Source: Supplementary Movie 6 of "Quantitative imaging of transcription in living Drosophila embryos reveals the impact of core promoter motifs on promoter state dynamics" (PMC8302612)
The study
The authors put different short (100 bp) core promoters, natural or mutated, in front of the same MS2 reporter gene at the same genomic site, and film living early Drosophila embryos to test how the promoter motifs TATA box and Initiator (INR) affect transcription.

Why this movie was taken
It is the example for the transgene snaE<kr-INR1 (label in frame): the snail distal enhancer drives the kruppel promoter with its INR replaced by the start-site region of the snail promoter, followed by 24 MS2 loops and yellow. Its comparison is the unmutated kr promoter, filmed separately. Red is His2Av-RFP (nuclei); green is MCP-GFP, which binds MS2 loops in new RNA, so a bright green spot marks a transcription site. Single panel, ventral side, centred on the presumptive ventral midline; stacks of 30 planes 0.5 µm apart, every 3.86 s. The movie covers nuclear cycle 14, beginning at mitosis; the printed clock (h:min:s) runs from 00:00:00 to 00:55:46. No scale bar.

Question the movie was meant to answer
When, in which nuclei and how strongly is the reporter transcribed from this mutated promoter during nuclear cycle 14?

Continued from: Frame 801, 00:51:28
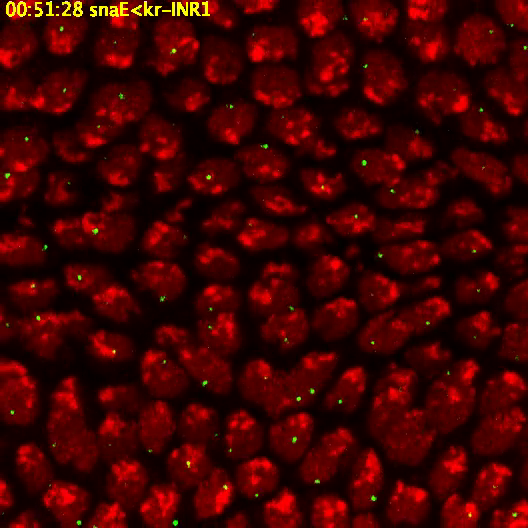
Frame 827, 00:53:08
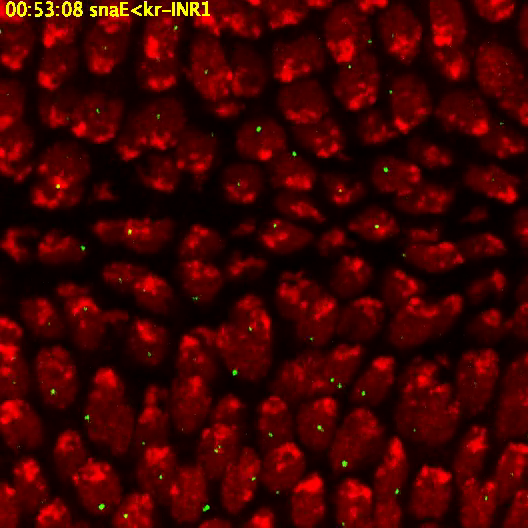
The ventral cells continue early furrow formation, and those near the midline now seem to be moving inward. Upper and lower nuclei keep converging, while midline nuclei, especially toward the left, shrink to faint slivers or vanish, leaving a darker strip. They are probably sinking below the imaged depth as their apices constrict; a groove is not directly visible.

On both sides, many outer nuclei lengthen toward the midline, with dense His2Av-RFP patches facing it in about nine-tenths of flanking nuclei and most MCP-GFP sites on the opposite side. If those patches are apical centromeric heterochromatin, as expected at this stage, the cells are tilting or being stretched toward the midline. The tissue also slides rightward, about twice as far on the left as on the right, so the earlier lengthening has turned into shortening along the midline.

Reporter transcription persists, but fewer than half the nuclei now show sites and weak ones are common. In the lower left, one elongated nucleus's locus strengthens by 51:43 and stays on, while another nearer the midline fades by 52:29, probably through reduced initiation, though sinking could dim it.

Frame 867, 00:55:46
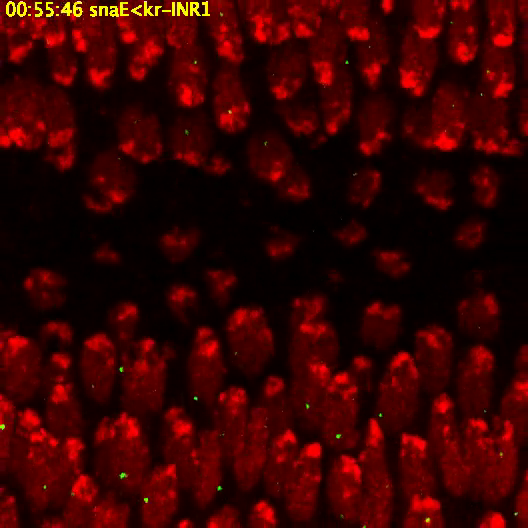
The ventral cells are now folding inward along the whole visible midline, which strengthens the case for furrow formation. The darker strip, earlier clearest toward the left, widens across the field, especially after 54:25. Midline nuclei disappear or shrink to small remnants dominated by dense His2Av-RFP patches, probably their last parts within the stack as the cells sink. Flanking nuclei lengthen further, dense patches toward the midline, as expected for cells tilted or stretched by the constricting centre. Nuclei at the left also move right while those at the right move left, so the visible tissue shortens along the midline as well as across it; contraction or larger-scale tissue flow could cause this.

MCP-GFP sites become sparse, from about 48 nuclei to about 20, most completely in the sinking nuclei, so depth probably explains much of that loss rather than promoter shutdown. Yet on the lower-left flank, one well-visible nucleus's site fades after 54:25 while its neighbour's stays strong, consistent with locus-specific initiation even now.

Over the cycle, this promoter was recruited gradually, reached essentially every ventral nucleus that could be followed, and kept switching; what the swapped INR changes still requires comparison with unmutated kr.

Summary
Syncytial ventral nuclei split their chromosomes in a wave (0:00–0:38), rounded up in telophase by 1:40, and swelled and decondensed from about 2:03. Dorsal and Twist presumably acted through the snail enhancer, but each locus still had to assemble Pol II at the mutated kr promoter. MCP-GFP marked a weak, short-lived site from about 6:10 and a first sustained one from 6:49. Recruitment then spread nucleus by nucleus: about five at 8:29, 47 at 15:34, 87 at 20:19 and 107 (about nine-tenths) by 25:51. Single loci kept brightening, fading and restarting while neighbours did the opposite, as expected for promoters switching between active and inactive states. Mean output fell slowly after about 27 minutes. Nuclei became angular by 40:00, probably during cellularization. From about 43:30 they crept toward the midline, faster after 46:00 and again after 48:22, and by 55:46 midline nuclei had largely sunk from view and flanking nuclei had stretched, consistent with ventral furrow formation. Sites then became sparse, probably largely through depth.

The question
The movie answers this largely. The reporter is silent through mitosis and the first six minutes. Half of the nuclei that could be followed start by about 17 minutes, 90% by about 24, and all 102 by about 34. Active nuclei are scattered at first; the lowest rows start about four minutes later than the upper ones but catch up. Output is strongest at about 25–27 minutes; by 47 minutes nearly three-quarters of nuclei show sites and mean signal is about half its peak. The unmutated kr movie starts at a similar time (median about 17 minutes) but spreads more slowly: about 68% of nuclei are active at 26 minutes, against 90% here. Its active sites are less than half as bright as displayed, and silent gaps longer than 90 seconds are more than twice as common. Its signal stays level from 26 to 40 minutes, so bleaching is unlikely to explain the decline here. This suggests that snail's start-site sequence raises output and steadiness more than it advances the first start. In another promoter, mutating Inr delayed onset and mainly lowered burst frequency (PMC8754644). The comparison is one embryo each, with unknown display scaling and a clock zero slightly earlier in mitosis for kr; polymerase number and burst rates need calibrated traces from several embryos.

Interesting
First, several nuclei that skipped the division leave the cortex: a double one fades from one end and is gone by about 4:07, a cluster near the lower edge disappears one by one by about 12:20, and one at the right edge, probably also undivided, crumbles by about 8:30. They were probably expelled inward after failed divisions. I am fairly confident they left the cortex, but not of the cause. Deeper stacks, a centrosome marker and Chk2 mutants would test this.

Second, some sites look double or elongated, then single again (18:47–23:01, 36:32). Replicated sister copies may separate briefly and burst semi-independently. Confidence is moderate to low, because RNA clusters could look similar. Labelling the locus DNA alongside MS2 would test it.

Third, from about 51:28 dense His2Av-RFP patches face the midline in nearly nine-tenths of flanking nuclei, while about three-quarters of MCP-GFP sites lie toward the far end; neither bias exists at 19–20 minutes. This could reflect retained Rabl orientation, with apical centromeres and a more basal transgene, made visible by cell tilting. The polarity is clear but its identity is uncertain; a centromere marker, membrane label and reporters at other chromosomal positions would test it.

